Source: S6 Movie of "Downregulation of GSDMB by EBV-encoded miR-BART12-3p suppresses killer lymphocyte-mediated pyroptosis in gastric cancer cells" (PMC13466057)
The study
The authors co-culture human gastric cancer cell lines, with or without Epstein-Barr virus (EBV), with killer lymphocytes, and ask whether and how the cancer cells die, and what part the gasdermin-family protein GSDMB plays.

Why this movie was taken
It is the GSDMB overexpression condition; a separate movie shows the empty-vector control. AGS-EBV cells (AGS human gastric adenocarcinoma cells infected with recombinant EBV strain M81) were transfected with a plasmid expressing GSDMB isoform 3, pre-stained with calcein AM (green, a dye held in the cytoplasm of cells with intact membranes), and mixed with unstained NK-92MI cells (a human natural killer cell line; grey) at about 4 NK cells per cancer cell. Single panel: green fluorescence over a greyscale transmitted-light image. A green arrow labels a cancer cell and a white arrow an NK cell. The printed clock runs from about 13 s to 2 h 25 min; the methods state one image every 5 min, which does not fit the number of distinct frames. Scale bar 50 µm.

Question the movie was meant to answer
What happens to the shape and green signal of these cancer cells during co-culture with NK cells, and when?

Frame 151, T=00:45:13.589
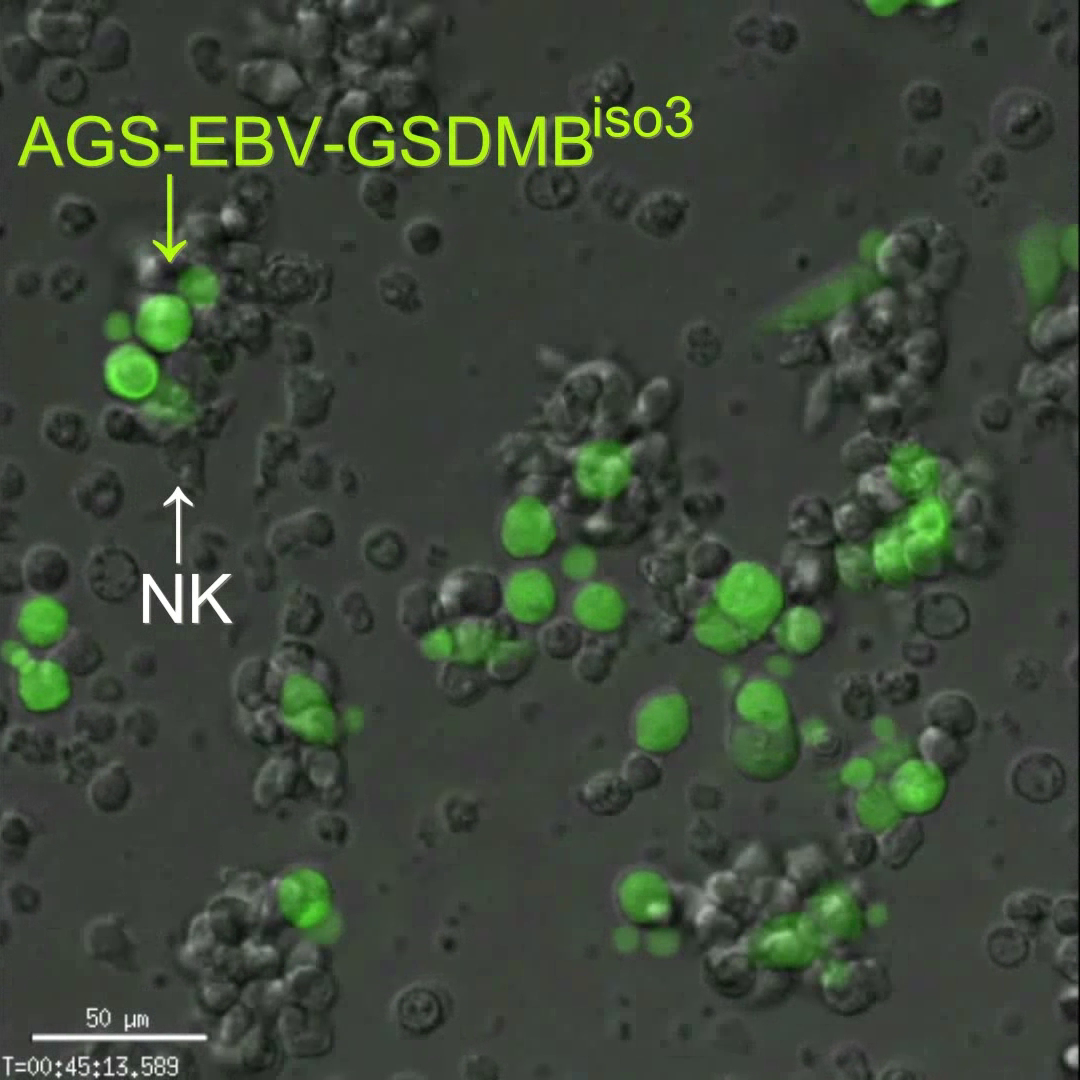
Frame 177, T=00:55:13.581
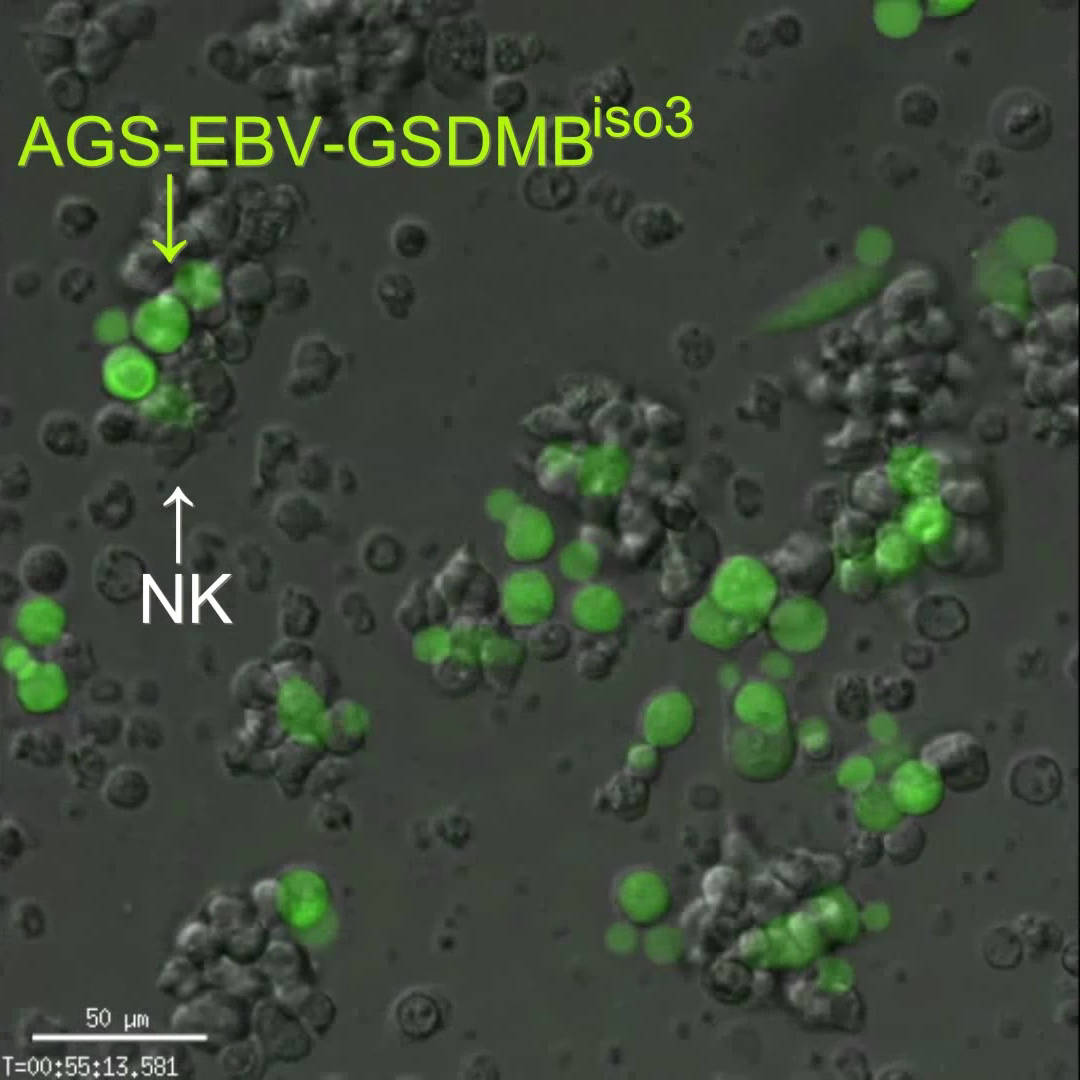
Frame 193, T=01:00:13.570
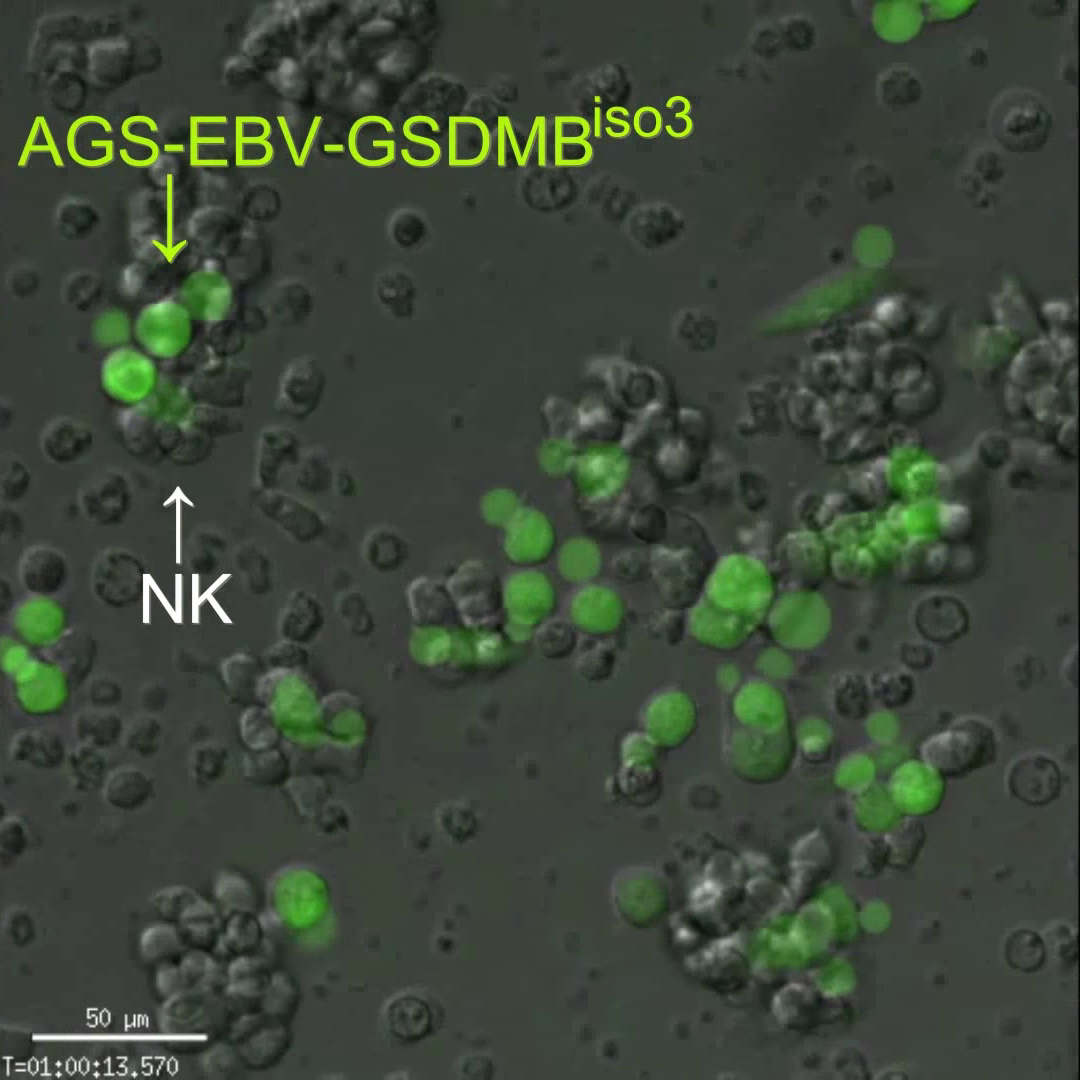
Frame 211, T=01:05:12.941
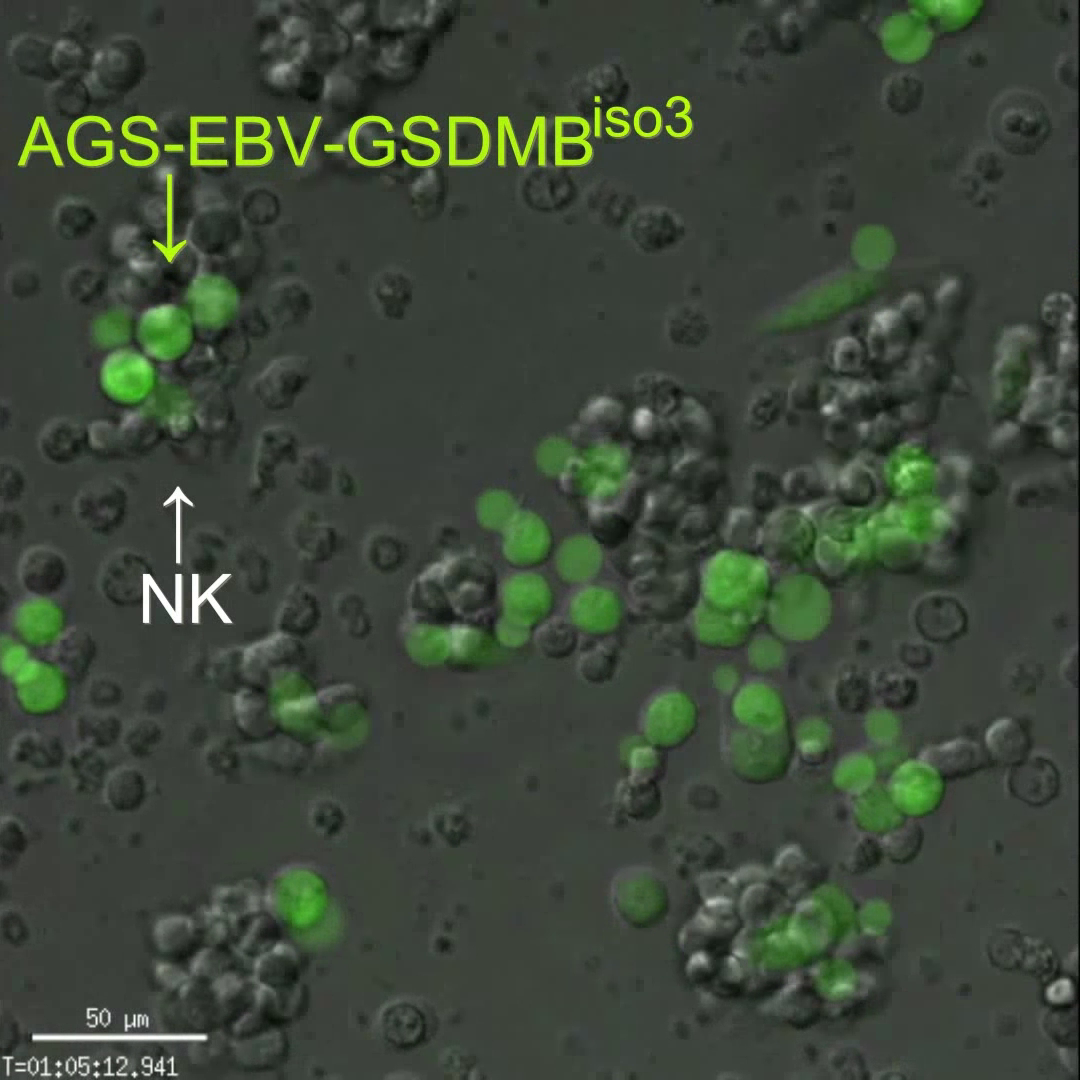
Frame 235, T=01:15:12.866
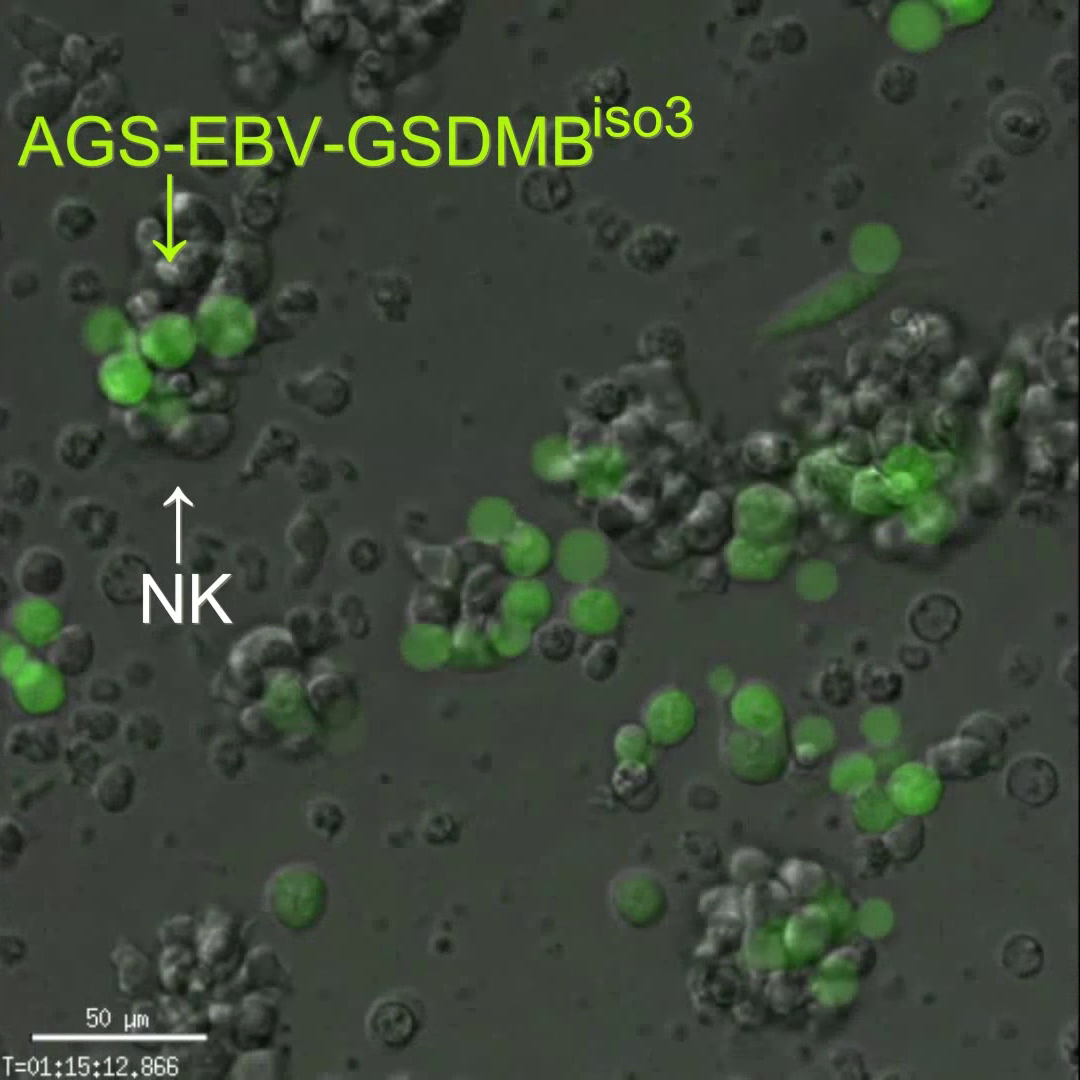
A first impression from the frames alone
Balloons stay paler than their parent cells for tens of minutes, yet empty in the same interval. Seen: the balloon of the largest pair is clearly dimmer than its parent from about 50 min to 1 h 10 min, then vanishes in the same 5-min step in which the parent dims. The spindle's balloon also drains with its cell. Established: calcein is a small molecule that should equilibrate through an open micrometre-wide neck within seconds to minutes, so a lasting difference in concentration is hard to reconcile with shared drainage. Inference: either the neck is very restrictive and both membranes fail together, or the cell body holds an extra bound or organelle pool of dye, so that the balloon shows free dye only. The second option predicts that the ghost's residual signal equals parent minus balloon, after correcting for thickness. In that case the paleness would not prove dilution by water, which the notes assumed.

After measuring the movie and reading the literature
Balloons and dying cells lose dye together
Balloons swelling from cancer cells under natural killer cell attack gain green dye as they grow and empty within the same five minutes as the cell they touch, but they are paler than their cells in only about half the cases, so their paleness is not good evidence of a blocked neck or of dilution.

When natural killer cells attack these gastric cancer cells, smooth green balloons grow from them. The first reader noticed balloons that look paler than their cells for a long time yet vanish when the cell dims, which seemed odd because a small dye should even out across an open neck.

What cannot be tested comes first. There is no photobleaching, z-stack or protein marker, and images are 5 min apart, so neck openness and the order of events within a step are inferred.

Lasting paleness is not a rule. The largest pair fits: its balloon holds about two thirds of the cell's signal from 50 to 70 min, then vanishes as the cell drops from 72 to 40. But the balloon is dimmer in only 8 of 14 pairs. The spindle and far-edge balloons, both named as paler, are brighter than their cells. In S1, cells without virus, the median ratio is 0.94.

Shared emptying holds up: 14 of 14 scored cells lose dye in the same step as their balloon, against about two by chance. In four the parent was chosen partly by co-loss; the ten chosen by contact remain far from chance. S1 gives six of six hand-picked pairs. Exceptions are one out-of-focus balloon that faded gradually while its neighbour stepped down, and one round cell that emptied with no balloon of its own. The empty-vector movie had no scoreable balloon.

A blocked neck is unlikely as the general answer. The spindle balloon nearly doubled its radius yet kept 73% of its intensity, where a closed bag would keep 14-27%. All six well-fitted balloons gained dye as they grew. They were being fed, so shared drainage follows naturally.

Why some balloons are paler is less certain. Emptied cells keep a green residue for tens of minutes, whereas emptied balloon sites fall almost to background, so a retained pool exists. The prediction that this residue equals cell minus balloon correlates at 0.89, but cell brightness alone does as well (0.91), and in S1 the prediction is far too small. Thickness and optics remain a strong rival. Viral GFP is not needed, since residue also appears without virus.

The paper counts ballooning cells and shows stills; no such measurement was found in the passages read. Retained organelles in pyroptotic corpses (PMC10611922) and swelling before sudden rupture (PMC6294780) are known. This is a modest new case, and the puzzle largely dissolves.

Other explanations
1. Sealed or very restrictive neck with lasting dilution. For: 0.61-0.68 for 20 min in the largest pair. Against: dye amount rises in 6 of 6 fitted balloons, ratio does not fall with growth, 6 of 14 balloons equal or exceed their cell, S1 ratios near 1. About 8%; a leaky restrictive neck in single pairs is not excluded.
2. Path length and optics alone. For: the spindle and edge cell, both spread and flat, reverse the sign; small balloons start dimmer and catch up (bUp 0.31 to 0.55; s1_e 0.71 to 0.99); ghost tracks parent brightness as well as it tracks parent minus balloon. Against: balloon profiles are flat-topped, not a widefield dome, and big round balloons stay dimmer than similar-sized cells. About 40%. Gamma and deconvolution are not known.
3. Viral GFP brightens cells. M81 exists as a recombinant BACmid (the passage names GFP only for the YCCEL1 cloning plasmid). Free GFP should also enter balloons, and ghosts remain in S1 without EBV. Under 10%, not tested.
4. Two membranes failing by coincidence. Against: 14 of 14 and 6 of 6, and P = 5e-6 for contact-only pairs. Cannot exclude two ruptures closely coupled within 5 min.
5. Artefact. Held frames are repeats, not extra data. Early bright cells are near clipping, so ratios were taken later.

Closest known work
Nearest opened: PMC10611922 (passages): calcein violet and MitoTracker in GSDMD pyroptosis; soluble content leaves, organelles stay in the corpse. Same principle as the green residue; no balloon-to-body comparison found.
PMC6294780 (passages): macrophage swelling up to 50% about 13 min before sudden rupture, with balloon-like blebs at rupture. Same late abrupt loss; differs in bleb timing and no balloon dye trace found.
PMC10154425 (passages): GSDMB N-terminal isoforms, swelling and PI uptake in HEK293T; no dye exchange found.
NINJ1 papers PMC9754625, PMC10307625 (search abstracts only): active final rupture.
Left as new: per-pair timing and dye gain of balloons in NK/GSDMB killing. Not found in searches 19-21, 33-35, 38, which cover titles and abstracts only.

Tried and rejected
Sealed-bag scaling rejected for 6 of 6 fitted balloons. Widefield sphere profile did not fit flat tops. Ghost = parent - balloon: correlates, but no better than parent alone, and fails in size in S1, so not used as proof. Balloon F radius fits latched onto a neighbouring edge and were dropped from dye-gain counts; balloon b1 (7 to 13 px) was fitted over only three images and also left out. First spindle ROI was off-centre, redrawn. S1 pair b overlaps its cell in the last image; S1 pair e overlaps at t11, so t10 was used. A wider check for exceptions added four co-emptying pairs, all with balloons not paler than their cell, one gradual fade, one round cell with no balloon of its own, and one unassignable S1 balloon. S5 had no scoreable balloon by eye.

